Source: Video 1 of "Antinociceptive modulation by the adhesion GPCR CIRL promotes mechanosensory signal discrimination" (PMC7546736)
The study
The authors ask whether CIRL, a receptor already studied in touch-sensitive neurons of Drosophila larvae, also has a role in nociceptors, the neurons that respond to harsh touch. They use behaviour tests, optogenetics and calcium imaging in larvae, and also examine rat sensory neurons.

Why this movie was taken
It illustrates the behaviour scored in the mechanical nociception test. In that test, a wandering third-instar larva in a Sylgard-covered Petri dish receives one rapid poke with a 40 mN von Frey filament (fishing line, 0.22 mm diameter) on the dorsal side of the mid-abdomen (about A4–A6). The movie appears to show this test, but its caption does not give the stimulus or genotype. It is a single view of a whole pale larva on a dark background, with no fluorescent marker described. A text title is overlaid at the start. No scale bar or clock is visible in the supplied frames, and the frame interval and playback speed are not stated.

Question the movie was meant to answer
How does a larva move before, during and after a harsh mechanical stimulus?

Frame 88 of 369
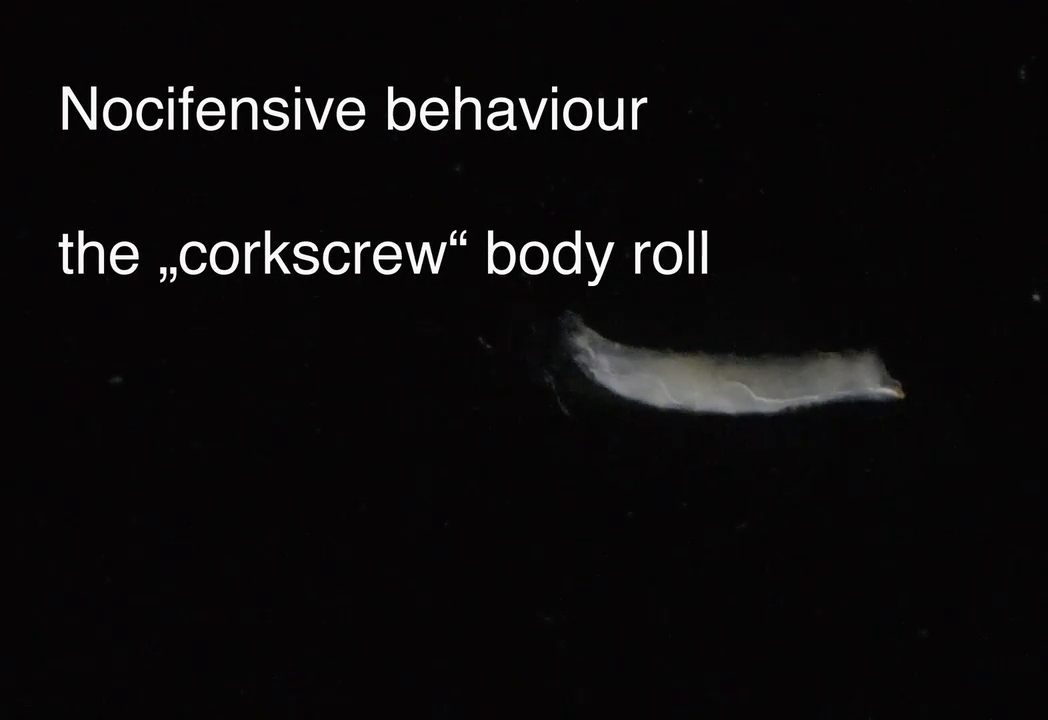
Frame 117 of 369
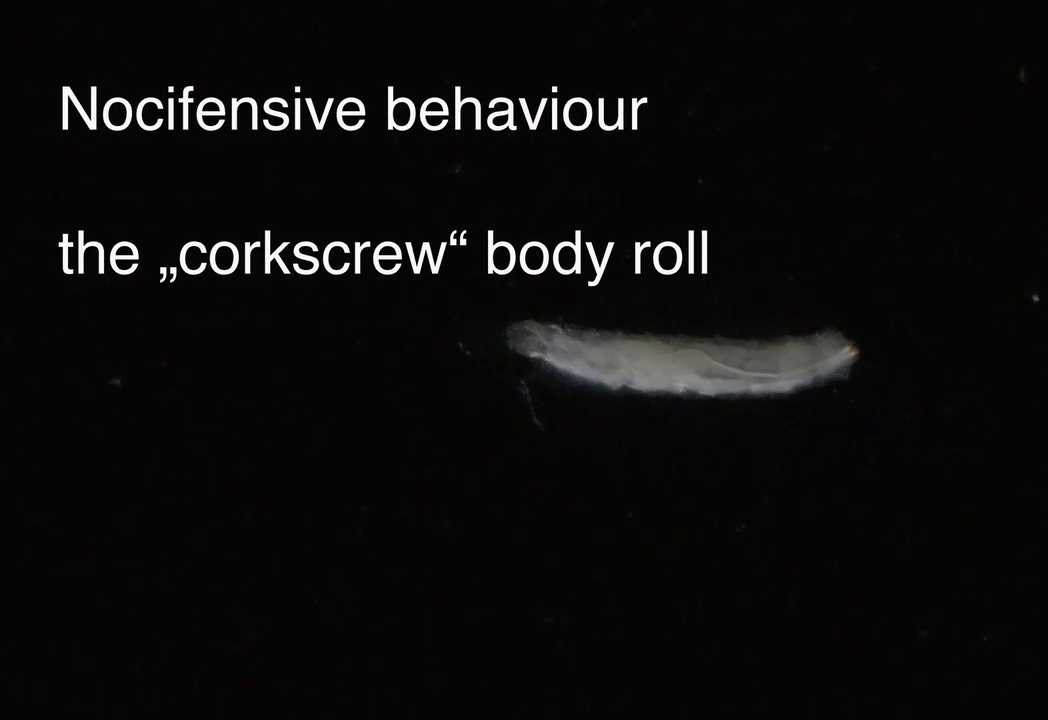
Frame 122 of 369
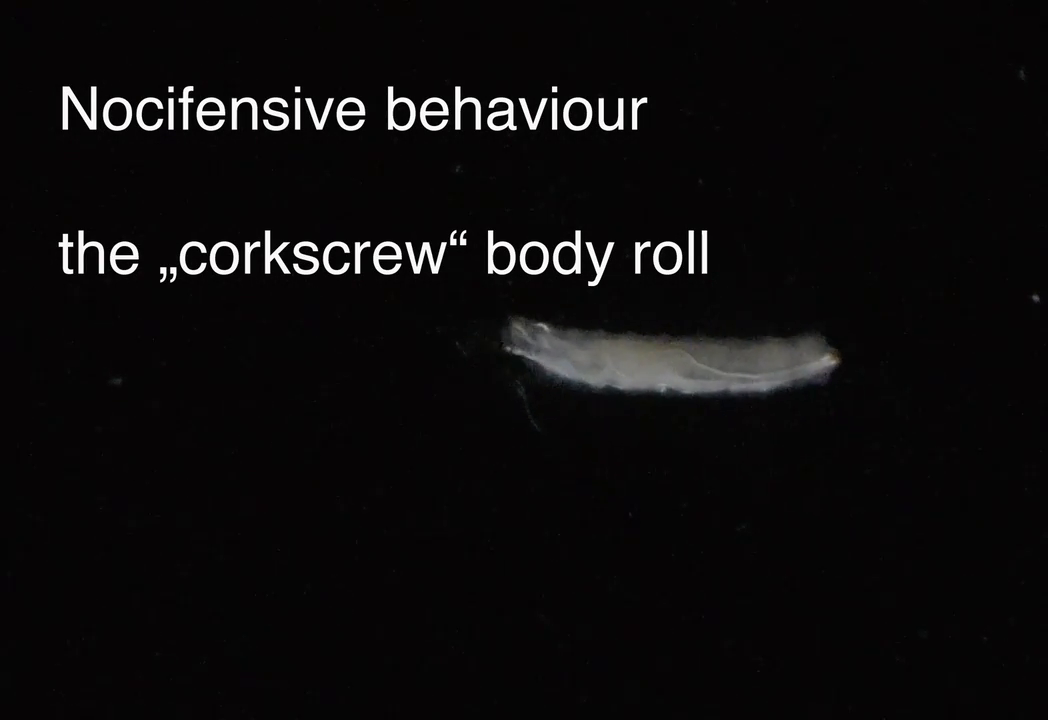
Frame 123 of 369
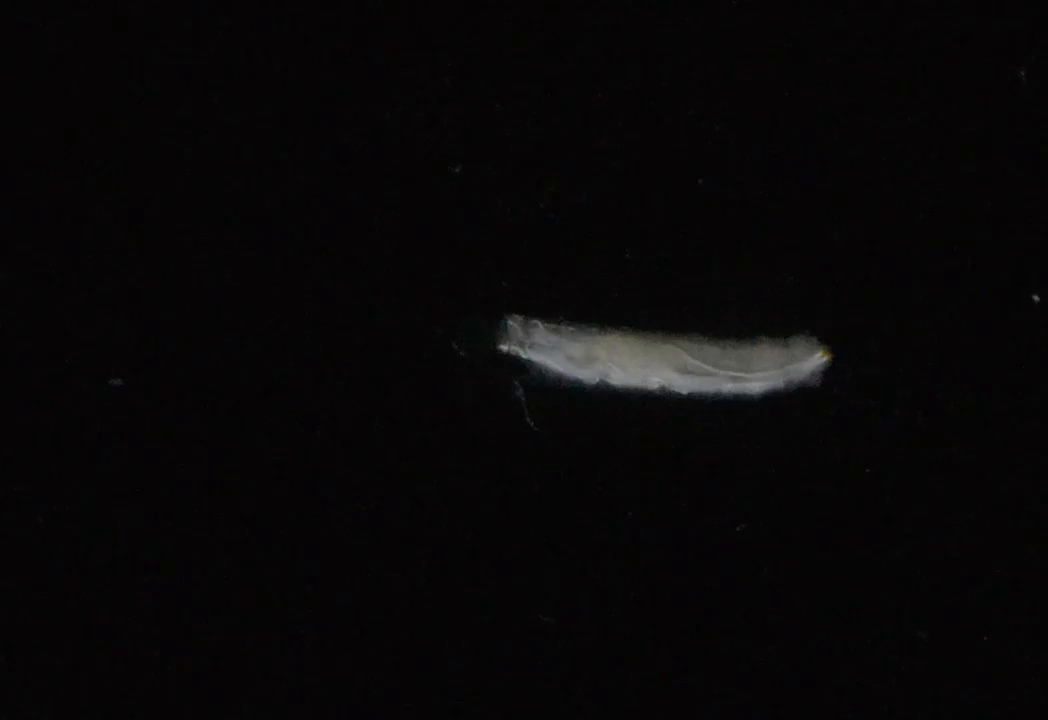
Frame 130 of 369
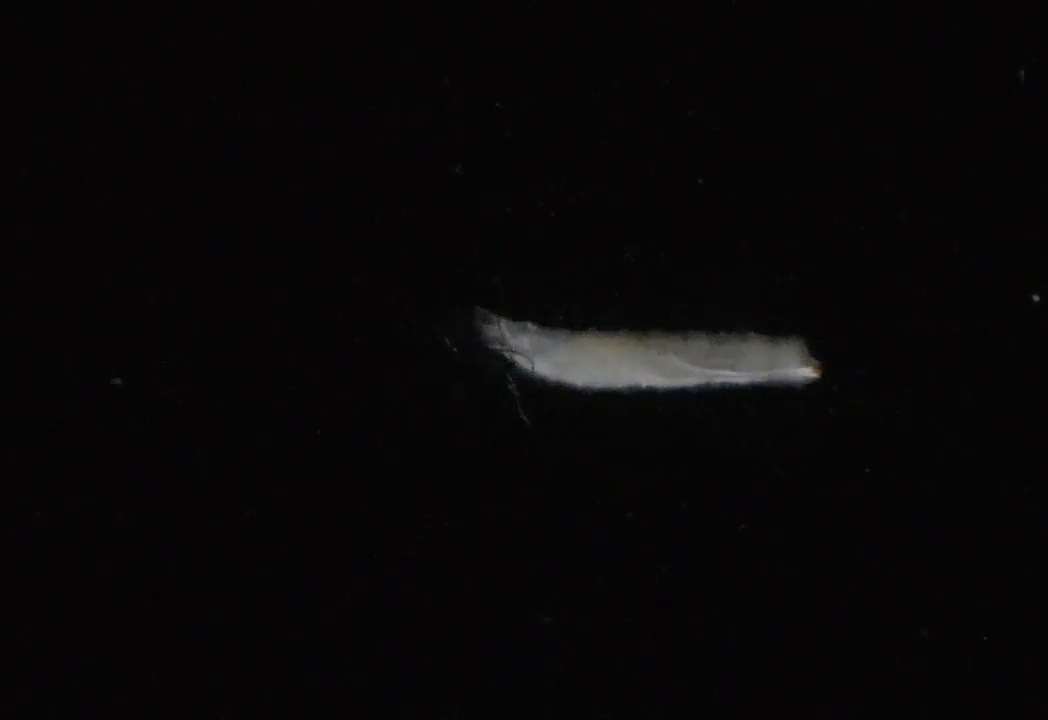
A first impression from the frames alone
The unexplained twist and C-bend may be a response to head contact with the strand. The notes left the twist at 124-131 without a trigger because the von Frey filament had not appeared. The sheets show the head reaching a loose strand at about 85-92, after which the strand shifts forward with the larva while dish specks stay put. At 124 it hangs beside the head, and by 130-131 it crosses the anterior body as a loop, just as the trachea moves to the flank and the body starts to bow. The larva may have snagged it, so head mechanosensory neurons, or the tug itself, could have caused the twist. Larvae are known to pause, withdraw or turn after gentle head touch. That the strand caused the twist is inference. If so, the movement is not a spontaneous fragment of the rolling programme, which weakens point 2 of my summary.

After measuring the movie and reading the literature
Larva twists before a poke; fibre cause unproven
In one film of one fly larva, a twist and bend that coincides with a fibre lying over the head also happened earlier with the fibre far away (once clearly, while the dish or camera was moving), so the fibre is not shown to be its cause.

What cannot be tested comes first. There is one larva, no companion movie and no fibre-free control, so the cause of the twist is open. My own test for a regular wobble also failed: bow, body length and tracheal position are not significantly phase-locked over frames 1-148 (p=0.13 to 0.75). Only body length shows a clear repeat at 44 frames.

The fibre and the movement are real. The fibre drifts over still dish specks, appears as a dark line over the head from about frame 124, and as a loop over the anterior body at 130-131, when the trachea moves to the flank and the body bows.

Other parts of the description fail. The tracked fragment was still 28-32 px from the body at frames 85-91. The fibre was already moving at 16-60, with the fragment 86-126 px away over 25-55, and larva and fibre shifted right together at 22-31 while the specks stood still. A fluid film would explain that, but this is inference. No tug is seen: the fragment moved only 2-3 px over frames 126-130 while the body swung beneath it.

Does the movement need the fibre? Bow, shortening and trachea-at-flank peak together in three events, at frames 8, 94 and 137; a fourth bow at 44 is weak and out of phase. In one of the three, frame 8, the fibre was about 166 px off, and that bow is the largest (55 px against 46 and 44). The 83-95 event starts before any visible crossing, though faint fibre could have touched unseen. Frame 8 is an imperfect control because the dish or camera was moving until about frame 15. By the reader's own criterion the crossing (124) precedes the twist (130), so a contribution of touch is not excluded; I give it 20%.

The likelier account, about 60%, is ordinary movement of a larva lying partly on its flank with poor grip. Bends and unbalanced bodies are described on lubricated dishes (PMC9958210) and lateral bending during ordinary crawling (PMC5117870). Against it, clear backward tail slip followed only one of four shortenings, and the tracheae also sat at the flank while the body lengthened at 12-27. A fragment of the rolling programme is possible but less likely: the rotation reverses, unlike the tight C after the poke.

The passages and figures of the source paper that cover this test do not mention a fibre or a pre-poke twist. The claim is limited to this larva.

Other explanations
1. Fibre contact contributes to the 130-137 event through head touch (about 20%). For: silhouette over the head at about 124, 6 frames before the twist, so the reader's refutation (twist first) was not met; gentle anterior touch causes withdrawal and head swings (PMC3514245). Against: same movement at frame 8 without the fibre near, and at 83-95 before visible crossing. An unseen faint contact at 83-95 cannot be excluded.
2. Mechanical tug (about 3%). For: co-motion r=0.86 at 85-130. Against: fragment moves only 2-3 px at 126-130. A slack fibre elsewhere could still pull.
3. Dish movement or handling disturbance (about 10% for frame 8; does not explain 94 or 137, where specks are still).
4. Spontaneous fragment of the nociceptive rolling programme (about 10%). For: bow plus partial axial rotation. Against: reverses each time, no full turn seen pre-poke; the post-poke C is tighter and present in most frames viewed from 230 to 365. No muscle or neural recording, so not excluded.
5. Splice at 130-131: specks do not shift and the bow rises continuously (13.5, 24.1, 31.6 px); no near-duplicate frames. Unlikely.

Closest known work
Nearest: PMC9958210 (opened at passages). Third-instar larvae on lubricated dishes show swing-tails, unbalanced body and poor forward progress; tail bending and body roll are named. Same: bends and axial imbalance during crawling. Differs: starch, glycerin or oil; quantified in a tube; the tail looseness it measures is clear in only 1 of 4 events here. Left as new: nothing established.
PMC5117870 (opened at passages): continuous rhythmic lateral bending during crawling, decoupled from peristalsis, compatible with the lack of locking here; no axial rotation in the passages read.
PMC3514245 (opened at passages): withdrawal, head swings and reorientation after gentle anterior touch.
PMC13615696 (opened at passages): evoked rolling begins with a C-bend, then full turns.
PMC3748116 (opened at passages): automated casts, hunches and rolls.
PMC4980675 (abstract only): larva-larva collisions.

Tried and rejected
A strict 44-frame rhythm of the whole wobble: withdrawn, as circular-shift tests were not significant. Tail slip as a regular feature: withdrawn, 1 of 4. Brightness centroid as a roll measure: too flat. Splice at 130-131: rejected. Aligned stacks to show that the loop pre-existed: inconclusive; faint spots drift with the fragment over 14-75 but the loop is not resolved. The automatic tracheal trace has some wrong picks (for example frame 58) and cannot tell hidden from flank-edge tracheae. Speck tracks before frame 16 are unreliable for some specks. Frame 149 onward is not usable for body outline because the holder enters.

